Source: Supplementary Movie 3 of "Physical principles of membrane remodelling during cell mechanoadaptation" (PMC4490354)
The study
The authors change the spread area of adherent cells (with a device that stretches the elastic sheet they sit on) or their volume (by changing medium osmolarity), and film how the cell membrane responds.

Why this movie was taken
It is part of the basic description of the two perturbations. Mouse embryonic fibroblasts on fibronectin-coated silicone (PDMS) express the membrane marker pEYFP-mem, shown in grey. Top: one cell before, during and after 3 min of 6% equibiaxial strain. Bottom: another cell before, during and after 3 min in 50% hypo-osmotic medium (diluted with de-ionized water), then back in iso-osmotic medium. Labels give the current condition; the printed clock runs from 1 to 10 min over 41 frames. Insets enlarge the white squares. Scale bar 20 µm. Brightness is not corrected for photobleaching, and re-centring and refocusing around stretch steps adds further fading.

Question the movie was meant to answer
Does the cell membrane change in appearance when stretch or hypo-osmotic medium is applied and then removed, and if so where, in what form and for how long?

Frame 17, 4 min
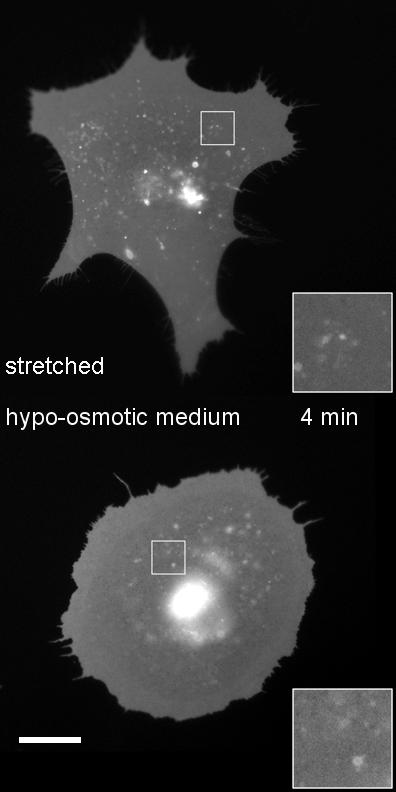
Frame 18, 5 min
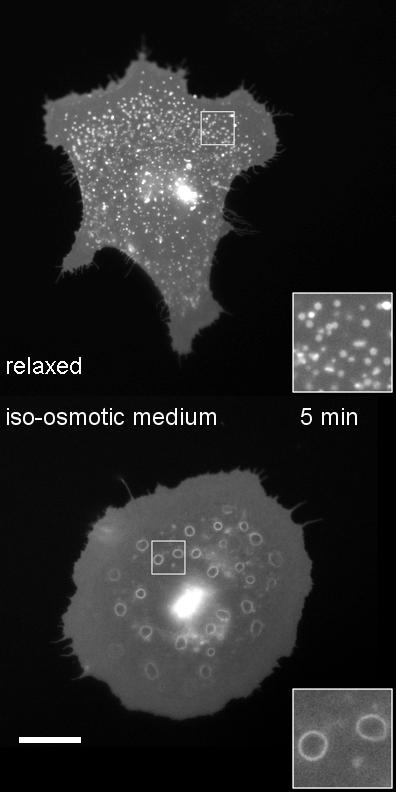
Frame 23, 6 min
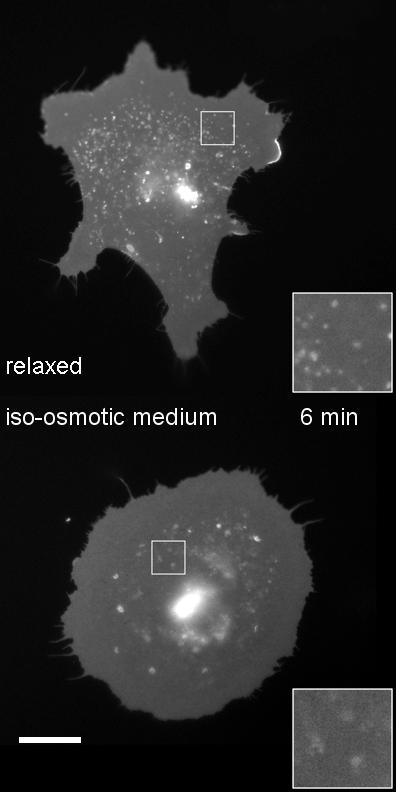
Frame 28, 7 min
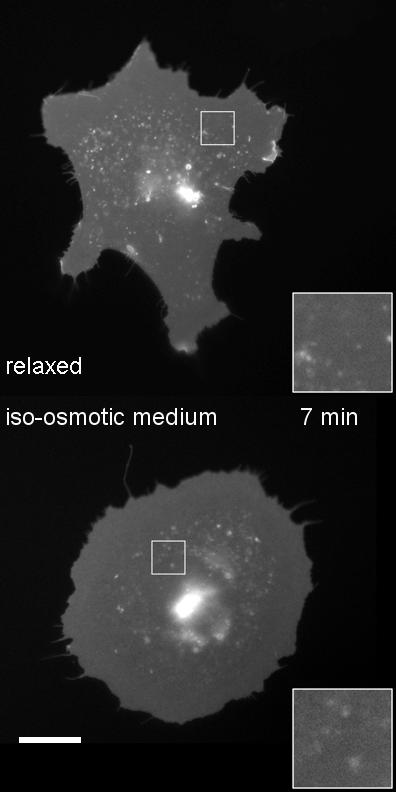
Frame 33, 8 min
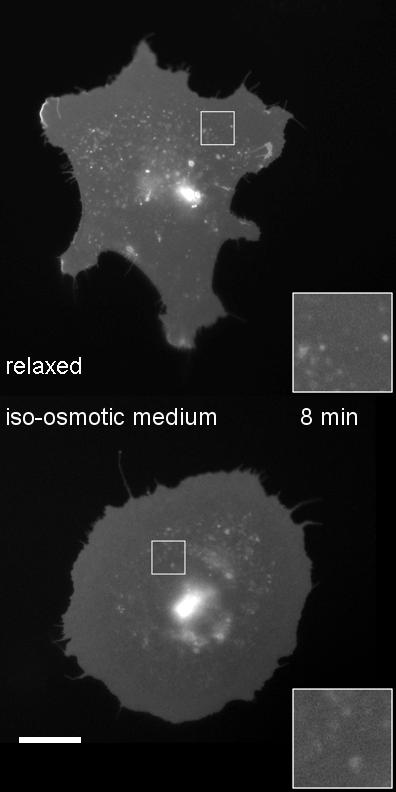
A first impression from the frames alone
Puncta seem to clear first beside the corner that ruffles first, and last beside the corner that ruffles late. In the frames, the box-side corner lights up first (22–23) and the puncta in the nearby boxed lamella are nearly gone by about frame 27. The opposite upper corner builds its strong crescent only around frames 33–36, and the puncta on that side persist longest. The lower arm clears early and its tip ruffles at about 26–27, which fits only loosely. It is known that resorption in these cells is described as active and that ruffles are actin-driven. Inference: both processes may read one local variable, such as actin assembly/Rac activity or membrane tension, so the cell recovers as a patchwork. Alternatively, membrane freed by flattening puncta may feed the adjacent ruffle. With only a handful of corners, coincidence is quite possible.

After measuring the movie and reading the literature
Membrane spots clear regardless of nearby ruffle timing
In the one cell in question, membrane spots left after stretch release vanish just as early beside the corner that ruffles late as beside the one that ruffles first; instead, spots nearer the cell edge tend to fade before inner ones.

The tests that would settle this, an actin or Rac reporter, blocked ruffling and many cells, cannot be run on these movies. The test that can be run, comparing clearing time with ruffle onset, goes against the claim in this cell.

When a stretched fibroblast is released, surplus membrane gathers into hundreds of bright spots that fade over minutes, while ruffles appear at its corners. The first reader thought spots fade first beside the corner that ruffles first and last beside the late one.

The ruffle order is real: box-side corner at frame 22, two tips at 27, upper-left corner strongly at 32-34. The pairing is not. Among spots that were absent before stretch, those beside the early corner clear in a median of 3 frames and those beside the late corner in 2 (n=13 each; wider zone p=0.53). The upper-left lamella is clean about ten frames before its crescent, and the top tip clears as fast without an early strong ruffle. Around this cell clearing and ruffle onset correlate weakly negatively. A robust link appears in 0 of 3 cells; one, Movie 5's lower cell, leans the predicted way at a threshold-dependent level.

What misled the eye is the flank behind the late corner. It stays spotted, but it held puncta before stretch; excluding them cuts its median clearing from 16.5 to 7 frames.

What is left is modest. Spots near the edge tend to fade before inner ones, with the same sign in 6 of 6 ATP-competent cells and an interval clear of zero in 5 of 6 by mean remaining signal, 4 of 6 by half-time. In the main cell the half-time interval just touches zero, and Movie 5's upper cell is inconclusive with 26 spots. At 21% strain most spots never halve, so the trend there concerns persistence. In the one ATP-depleted cell spots do not fade, which rules out bleaching as the decay but cannot test the gradient.

The cause is untested. Local outward re-spreading, the obvious candidate, did not predict clearance by sector in any release. More active peripheral actin is inference; leftover central endosomes could also add to the trend.

The source paper describes resorption as actin- and ATP-dependent and pools spots without position. The nearest later paper shows Rac1-Arp2/3 actin flattening individual evaginations. Neither, in the passages read, reports a regional order. As proposed, the coupling between ruffle onset and nearby clearance is not supported, though a weak link in other cells cannot be excluded.

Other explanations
1) One local variable (Rac/actin/tension) times both ruffle and clearance: about 10%. For: Rac1 alters evagination decay (PMC10569792); Movie 5 bottom leans this way. Against: late corner clears as early as early corner; main-cell rho negative; Movie 6 control rho -0.29 to 0.28, not robust.
2) Freed membrane feeds the adjacent ruffle: about 5% as a local effect. For: at both corners clearing precedes the crescent. Against: about ten frames apart at upper left; top tip clears without an early ruffle. A whole-cell version is untested.
3) Older endomembrane puncta mimic slow clearance: real contributor on the flank (about 80%). It shrinks but does not abolish the edge gradient.
4) Brighter spots last longer: rho 0.58 in main, partly built in because the clearing threshold is absolute.
5) Local lamellipodial re-spreading drives edge-first clearing: about 15%; sector edge advance does not predict clearance, though angular sectors are a coarse test.
6) Drift, focus or bleaching: below 5%; see checks and the ATP-depleted cell.

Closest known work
Nearest opened: PMC10569792 (Quiroga et al., eLife 2023; passages). Same: stretch-release spots resorbed by IRSp53-Rac1-Arp2/3 actin at each evagination; active Rac1 speeds, dominant-negative slows. Differs: spot by spot; no edge-to-centre order or ruffle timing in passages read. PMC4490354 (source, opened): ATP- and actin-dependent resorption within about 2 min; no spatial order. PMC11006906 (passages opened): Salmonella ruffles use RAB10 tubular reservoirs; same idea of reservoirs feeding ruffles, different trigger and reservoirs. PMC6925243 (abstract only): Abl-FBP17 and caveolae; different structures. Left as new: only the edge-first order, descriptive.

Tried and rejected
Absolute-brightness ruffle threshold gave false onsets at always-bright sectors (main rho -0.41, Movie 5 bottom 0.13-0.19, Movie 6 -0.12 to -0.23); replaced by rise over early frames at three cut-offs. Without removing older puncta the upper-left flank looks far slower. Early edge advance as the cause of clearance: no correlation in any release. Movie 5 top: bright endomembranes leave 26 of 238 spots, inconclusive. Movie 8 21%: many spots grow rather than clear (21% halve), so its gradient is about persistence rather than resorption. Cannot be run here: Rac/F-actin reporter, ruffle blockade, many-cell sampling.

